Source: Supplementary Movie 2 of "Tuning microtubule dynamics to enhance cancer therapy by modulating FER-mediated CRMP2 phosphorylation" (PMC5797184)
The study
The authors examine how the microtubule-associated protein CRMP2 acts on microtubules, and whether phosphorylation of CRMP2 by the tyrosine kinase FER alters this. The wider interest is the response of ovarian cancer cells to paclitaxel.

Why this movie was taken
It is one of three cell-free assays with purified proteins: no CRMP2, CRMP2 (this movie), and CRMP2 phosphorylated by FER. Tubulin was purified from pig brain. Rhodamine-labelled GMPCPP microtubules (10% labelled) were introduced into a flow cell coated with anti-α-tubulin antibody. Then 7.5 µM rhodamine-tubulin (50% labelled) with GTP and 400 nM unphosphorylated CRMP2 was added. Imaging is by TIRF microscopy (150× objective), which shows fluorescence near the glass. The grey signal is rhodamine-tubulin; CRMP2 itself is not labelled. Single small field, no printed labels. The methods give one image every 5 s for 5 min, but this file has 46 frames, so the exact time span shown is unsure. No scale is given.

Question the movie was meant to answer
With CRMP2 present, does the length of a single microtubule change over time, and if so how, at what rate and at which end?

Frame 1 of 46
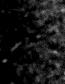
Stripped of cells, this system is a microtubule, its pool of αβ-tubulin dimers and CRMP2. The GMPCPP microtubules act as seeds: their nucleotide hydrolyses very slowly, so they resist depolymerising, and antibody to α-tubulin holds them on the glass. GTP-tubulin adds to either end, normally faster at the plus end. Hydrolysis then leaves a GDP lattice that survives only while its end stays capped, so an extension can grow, pause or suddenly shrink back to the seed. In other work CRMP2 binds tubulin dimers and promotes assembly. The experiment asks whether unphosphorylated CRMP2 changes growth or shrinkage here, and at which end.

At the start, one short, straight filament lies isolated on the glass, probably a seed, perhaps already carrying some new polymer. New lattice should look brighter than seed, being 50% rather than 10% labelled, but no clear boundary separates the two along this rod, so I cannot assign its polarity. The compact spots nearby may be aggregates or very short polymers, and the mottled signal beyond is probably adsorbed or near-surface tubulin, which would hide filament ends there. CRMP2 is unlabelled, so its binding must be inferred. One frame gives a starting length, not a rate.

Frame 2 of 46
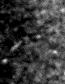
The microtubule has not measurably grown or shrunk over this interval. Both ends lie almost where they were, and the slight apparent advance of the end nearer the mottled area is no larger than the blur at that tip. This is expected even if dimers are adding steadily. At 7.5 µM tubulin, plus ends in comparable assays usually grow around a micrometre per minute or less, so one 5 s step (if that spacing holds) would add at most about 0.1 µm, below optical resolution. The lack of change therefore says nothing yet about CRMP2, but it does argue against a rapid, extensive collapse here.

The rod and the brightest compact spots have kept their positions, so they are probably fixed to the glass. Signal rose across the whole field, more likely from free tubulin near the surface or an illumination or compression change than from new polymer. It also obscures the faint streak seen earlier, whose loss cannot be read as depolymerisation.

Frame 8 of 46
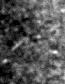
The microtubule is probably starting to elongate at one end. The end facing the mottled area reaches slightly farther along the rod's own axis in the last two frames than at the start, by roughly a tenth of its length, while the opposite end holds its place. The gain is not smooth, because the tip fades in between, so this is tentative until the extension persists. The hazy patch just beyond the tip was there before the end approached it, so it should not be counted as new polymer, and it now makes the true tip harder to place.

Net addition of GTP-tubulin at one end would explain this asymmetry, with the advancing end the likelier plus end, though polarity is still unproven. Sliding is less likely, since the rear end did not follow. I see no sustained shortening. Whether CRMP2 contributes cannot be judged without the control's rate.

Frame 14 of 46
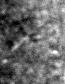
The microtubule's elongation now looks real, and it is confined to one end. The polymer runs continuously up to the hazy patch that lay beyond the rod, and that reach persists from about frame 10 onward. The opposite end has stayed put, so dimers are being added at one tip rather than the whole filament sliding. The filament is roughly 30% longer than at frame 8. The hazy patch was there before the tip arrived and sits slightly to one side of the filament's axis, so it is probably material stuck to the glass rather than young polymer.

Most of the gain seems to come in the first two or three frames, with little after that. This could be a brief slow phase, but the tip is passing the patch: merging with it would make the first advance look too large and hide the next one, and the departures from steady growth are no larger than the blur. I see no lasting shortening, so the GTP cap has probably held. The advancing end is probably the plus end. The new segment is not clearly brighter than the rest, despite its denser label, so brightness cannot mark where the seed ends. CRMP2's contribution remains untested without the control.

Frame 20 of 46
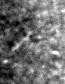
The microtubule is still elongating at the same end, adding a little over a quarter to its length at frame 14. The tip emerges past the hazy patch from about frame 16 as a faint extension that becomes distinct by frames 18 to 20. Averaged over the interval the tip moves at much the same pace as it did between frames 8 and 14, so the apparent near-standstill was at most a short slow phase, and may only be the patch hiding the tip. The opposite end still holds its place, arguing against sliding and strengthening the case that this is the plus end.

The new segment seems to leave the rod at a slightly steeper angle, but the apparent bend sits exactly at the fixed patch, which lies to one side and pulls the outline toward it. On either side of the patch the filament follows nearly the same line, so I see no need for a bent or swinging tip. A short filament joining end-to-end is also unlikely, since the extension lengthens step by step, as dimer addition would make it.

Without any sustained shortening, the GTP cap appears to have lasted. CRMP2 could help by supplying dimers or stabilising the tip, but this movie alone cannot show that.

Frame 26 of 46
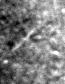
The microtubule is still elongating at the same end, with no visible catastrophe. Its tip moves forward steadily through frames 21 to 26, adding a little over 20% to the length at frame 20, while the opposite end stays fixed. The pace is the same as over the previous six frames, so dimers are joining at a nearly constant net rate at the probable plus end, with the GTP cap presumably intact.

The extension has become continuous, and its contrast above the local background is close to that of the older rod. It looks brighter partly because the background rises in that direction. A fivefold denser label should make new lattice stand out more than this, so either the older rod already carries some dense polymer or the display compresses the difference. The line of the filament is unchanged on both sides of the fixed patch, so the kink there is probably an overlap with adsorbed material rather than a bend or a join between two filaments.

A fainter streak lies ahead of the tip and partly overlaps a spot that was there from the start, so I do not count it as polymer. Sustained growth is compatible with CRMP2 promoting assembly, though not proof of it.

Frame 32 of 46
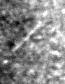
The microtubule continues to elongate at its probable plus end, adding just under 20% to its length at frame 26 while the opposite end stays fixed. The tip keeps its earlier pace until about frame 29, then reaches a bright spot that has sat on the glass since the first frames. From there to frame 32 the spot and the filament merge, so the tip is hard to follow and any slowing is uncertain.

The faint streak seen ahead of the tip at frame 26 lay on this path and partly over that spot. It may have included young polymer held above the glass, but adsorbed tubulin explains most of it. If some was polymer, part of the gain is lattice settling into the illuminated layer rather than new dimers.

The filament is now about 2.8 times its starting length, with no sustained shortening. Old and new parts lie along almost one straight line, as expected for continuous growth from a single seed rather than an end-to-end join. Prolonged growth without visible shrinkage fits CRMP2 supporting assembly, but the control is still needed.

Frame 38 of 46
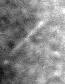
The microtubule gains roughly another 10% of its length at its probable plus end while its tip crosses the bright spot. The front is hard to place until about frame 34, because the spot is as bright as the polymer; beyond it, a tapered edge moves ahead through frames 35 to 37. Growth may be a little slower than before, but the overlap could produce the same impression, so I do not call it a pause. The broad, bright tip region is largely the fixed spot seen through the new lattice: that spot was already this wide before the filament reached it.

The opposite end shows no lasting movement, so minus-end assembly is not detectable here. Its fading at frame 38, like the faint tip edge in that frame, is not depolymerisation: the fixed spots lose contrast too, as image detail drops across the field.

No catastrophe is visible, so the GTP cap probably still holds. CRMP2 could be stabilising the tip, but a filament that simply has not yet lost its cap would look the same.

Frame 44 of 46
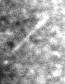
The microtubule keeps growing at its probable plus end, adding about 15% to its length. With the tip now clear of the bright spot, its front edge is easier to follow, and it is still moving forward from frame 42 to 44 at close to the rate seen around frames 14 to 29. This makes it likely that any slowing at the spot was brief or only apparent.

The opposite end reappears sharply and keeps its place through frame 44, confirming that its fading at frame 38 was not depolymerisation and giving no support to minus-end growth.

The distal part looks broader and brighter than the older rod, but this need not mean a different lattice. It lies over the fixed spot and on the brightest background, where tubulin signal has been accumulating, and much of it is now at the top of the display range, which flattens and widens it. Just beyond the spot the filament is about as wide as the original rod, so a second polymer or a bundle is not required. Continued growth without visible shrinkage fits a persistent GTP cap; whether CRMP2 sustains it still needs the control.

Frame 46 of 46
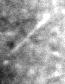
The microtubule is still growing at its probable plus end in these last frames, by about 3 to 4% of its length. That is small because only two frames have passed; it matches the pace of the preceding frames, so the tip has not entered a pause. A faint trace beyond the opposite end appears as that end loses contrast, too weak to count as minus-end assembly.

Over the movie the filament reaches about 3.7 times its starting length, within the uncertainty of a bright, hazy tip. After a near-static start of about six frames it grew at an almost constant rate from one end, with no sustained shortening. If frames are 5 s apart, that is more than three minutes of growth without visible catastrophe, but without a scale I cannot give an absolute rate.

The background signal has also risen steadily since the start, probably as labelled tubulin gathers near the glass, so the medium around the filament was not constant. Steady growth of this kind is what CRMP2-supported assembly would look like; attributing it to CRMP2 needs the control, and any FER effect needs the phosphorylated assay.

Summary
A stabilised GMPCPP microtubule seed, held by antibody, gives GTP-tubulin a template to extend, and new lattice survives while its end stays capped. Here one filament lengthened from one end, probably the plus end, with the opposite end nearly fixed. After about six almost static frames, an advance began by frame 8 (about 35 s, if frames are 5 s apart) and was convincing by frame 14 (65 s). The filament was about 2.4 times its starting length by frame 26 (125 s), just over 3 times by frame 38 (185 s) and about 3.7 times by frame 46 (225 s).

Growth was close to steady. The apparent slow phases fall mainly where the tip crosses a hazy patch and a bright spot that were on the glass from the start, so they are not secure pauses. No sustained shortening appeared. The lattice probably stayed capped, but neither the cap nor CRMP2 is visible.

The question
The movie answers this partly. With CRMP2 present, the microtubule lengthens at one end only, as far as can be seen. From frame 7 the rate is about 7% of starting length per frame, or 0.8 starting lengths per minute at 5 s per frame. Without a scale, no rate in micrometres per minute is possible, and plus-end identity is inferred from asymmetry.

The companion movies allow a rough comparison if scale and timing are the same. Without CRMP2, one filament's tip averaged about half this speed and another's about a quarter, though the faster one sped up late to about three quarters of it. With phosphorylated CRMP2, one filament shortened abruptly near frame 20 and another barely grew until about frame 24, then grew at close to the rate seen here. Faster, uninterrupted growth with CRMP2 is therefore suggested, but a few filaments cannot establish it. In other work a CRMP2 fragment at a much higher dose (10 µM) raised growth from 5.4 to 9.0 nm/s (PMC5587665).

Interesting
First, the background rises severalfold here and with phosphorylated CRMP2, but stays nearly flat after the first frames in the control. CRMP2 might promote tubulin assembly or gathering near the glass; flow, focus or surface differences between chambers could do the same. Confidence in the rise is high, in any CRMP2 cause low. Measure tubulin with and without CRMP2, without seeds, at fixed display settings.

Second, the distal part looks broader and brighter and the filament seems kinked, yet both features sit on material that was there beforehand. Beyond the spot the filament is no wider than the original rod, and its line hardly changes. Confidence that bundling, joining or straightening need not be invoked is moderate. Label seed and new tubulin in different colours to settle it.

Third, no catastrophe appears in about 225 s, whereas one is visible with phosphorylated CRMP2. Unphosphorylated CRMP2 might stabilise the tip, but the two control filaments also show no clear catastrophe. Confidence that no large collapse occurred is high; in a CRMP2 effect, low. Compare catastrophe frequency across many filaments and CRMP2 doses.

